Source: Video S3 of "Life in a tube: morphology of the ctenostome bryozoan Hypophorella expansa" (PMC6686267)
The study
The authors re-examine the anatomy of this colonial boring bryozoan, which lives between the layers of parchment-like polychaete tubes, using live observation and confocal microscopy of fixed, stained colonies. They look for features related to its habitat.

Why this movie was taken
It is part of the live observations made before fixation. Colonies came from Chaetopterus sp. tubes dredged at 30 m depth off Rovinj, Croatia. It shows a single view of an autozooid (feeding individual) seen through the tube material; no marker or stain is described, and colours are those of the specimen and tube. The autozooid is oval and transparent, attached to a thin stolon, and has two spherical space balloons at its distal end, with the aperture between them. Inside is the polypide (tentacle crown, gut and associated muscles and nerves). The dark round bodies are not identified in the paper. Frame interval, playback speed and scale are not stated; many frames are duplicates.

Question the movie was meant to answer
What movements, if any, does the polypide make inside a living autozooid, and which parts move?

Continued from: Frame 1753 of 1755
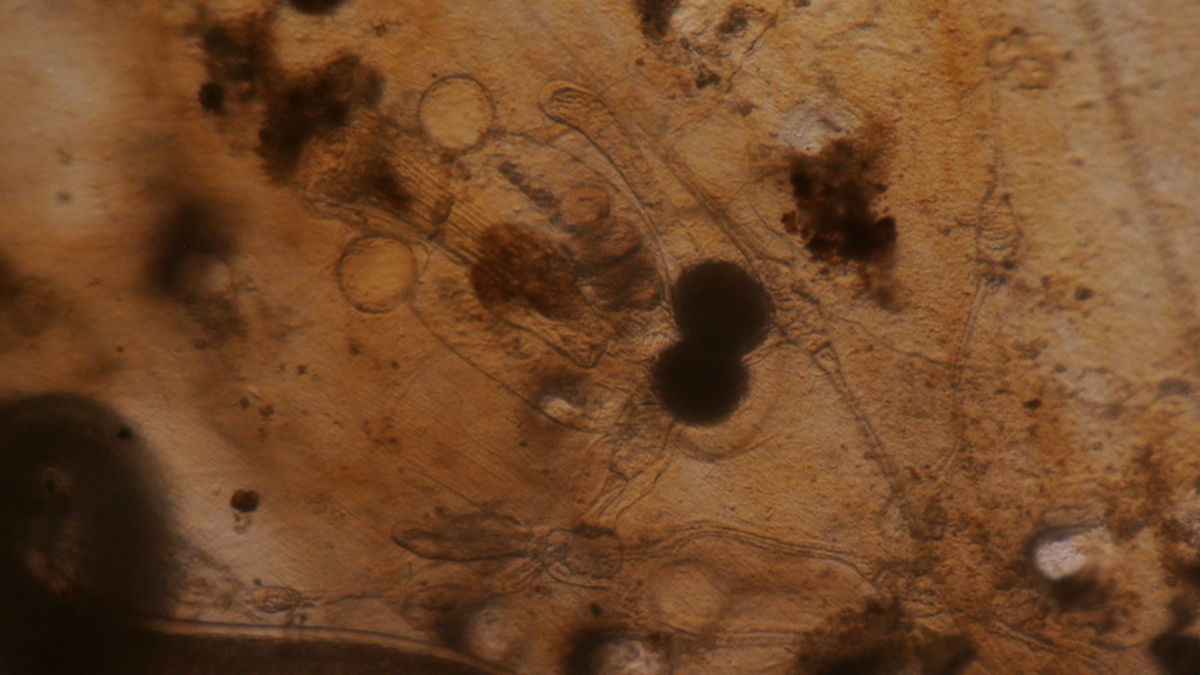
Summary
The autozooid keeps its polypide retracted throughout, yet repeatedly moves it. In other ctenostomes, parietal muscles raise coelomic pressure to push the tentacle crown out, and retractors pull it back (PMC5992719, PMC7317743). Here, gut and apertural tissue advance together near frames 89, 620–645, 1036–1048 and 1378–1440, separated by long rests. Withdrawals combine slow slides with abrupt tugs near 217, 253, 745 and 1120, each within a few frames. Those at 253, 745 and 1120 are followed by smaller tugs (for example 1129, 1147, 1168 and 1183). The gut lobes beside the stomach region shift the opposite way at the larger tugs. The apertural wall also acts locally: it folds inward until about 360 and reopens smoothly by 517 with little gut movement. Only the fourth push changes the comb-like rows on both flanks, and a slow cystid narrowing of about 2 percent follows it, recovering by the end. Changes of outline around 1673–1685 are refocusing. Retractor twitches against coelomic pressure probably move the polypide, and apertural muscles the folds. Without a stated frame interval, speeds cannot be given.

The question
The movie answers this partly. The polypide clearly moves: the brown gut region, probably stomach or caecum, shifts and changes shape, and the parallel strands, probably folded tentacles, straighten and slacken with it. The apertural tissue moves most, sometimes almost alone (257–517). The small brown body at the inner end of the vestibule stays anchored. The space balloons hold still, and the cystid changes width only slightly and only after the largest push, so these are internal movements. No tentacles emerge, so neither feeding nor full eversion is shown. Peristalsis, ciliary beating and gnawing are not demonstrated, and which muscles cause the shifts remains inferred.

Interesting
1. Abrupt inward tugs come in series and relax slowly (253–325, 745–766, 1120–1183), while the apertural wall folds and opens with little gut movement (257–517). I am confident of the sawtooth pattern, and fairly sure that aperture and gut can move separately, but not of the function. Time-calibrated high-speed imaging alongside phalloidin-stained retractor and apertural muscles could test it.

2. The comb-like rows spread into wavy elements as the fourth push starts, close by about 1430, and thin while the cystid narrows (about 1500–1590). One row also loosens in part without a push (390–420). In Video S2 a similar row spreads around full protrusion and closes after retraction, so these are probably parietal muscles and the fourth push an incomplete protrusion. The first three pushes show no such change and may be simple retractor slackening. Tracking these bundles and cystid height from the side, with and without a muscle relaxant, would help.

3. Two opaque spheres share a thin envelope at a focal level different from most of the polypide (1673–1685), and stay still through every push. They could belong to an overlapping organism or a separate chamber; an overlapping body seems likelier, with low confidence. Confocal stacks with nuclear staining, then sectioning or DNA barcoding, could decide.

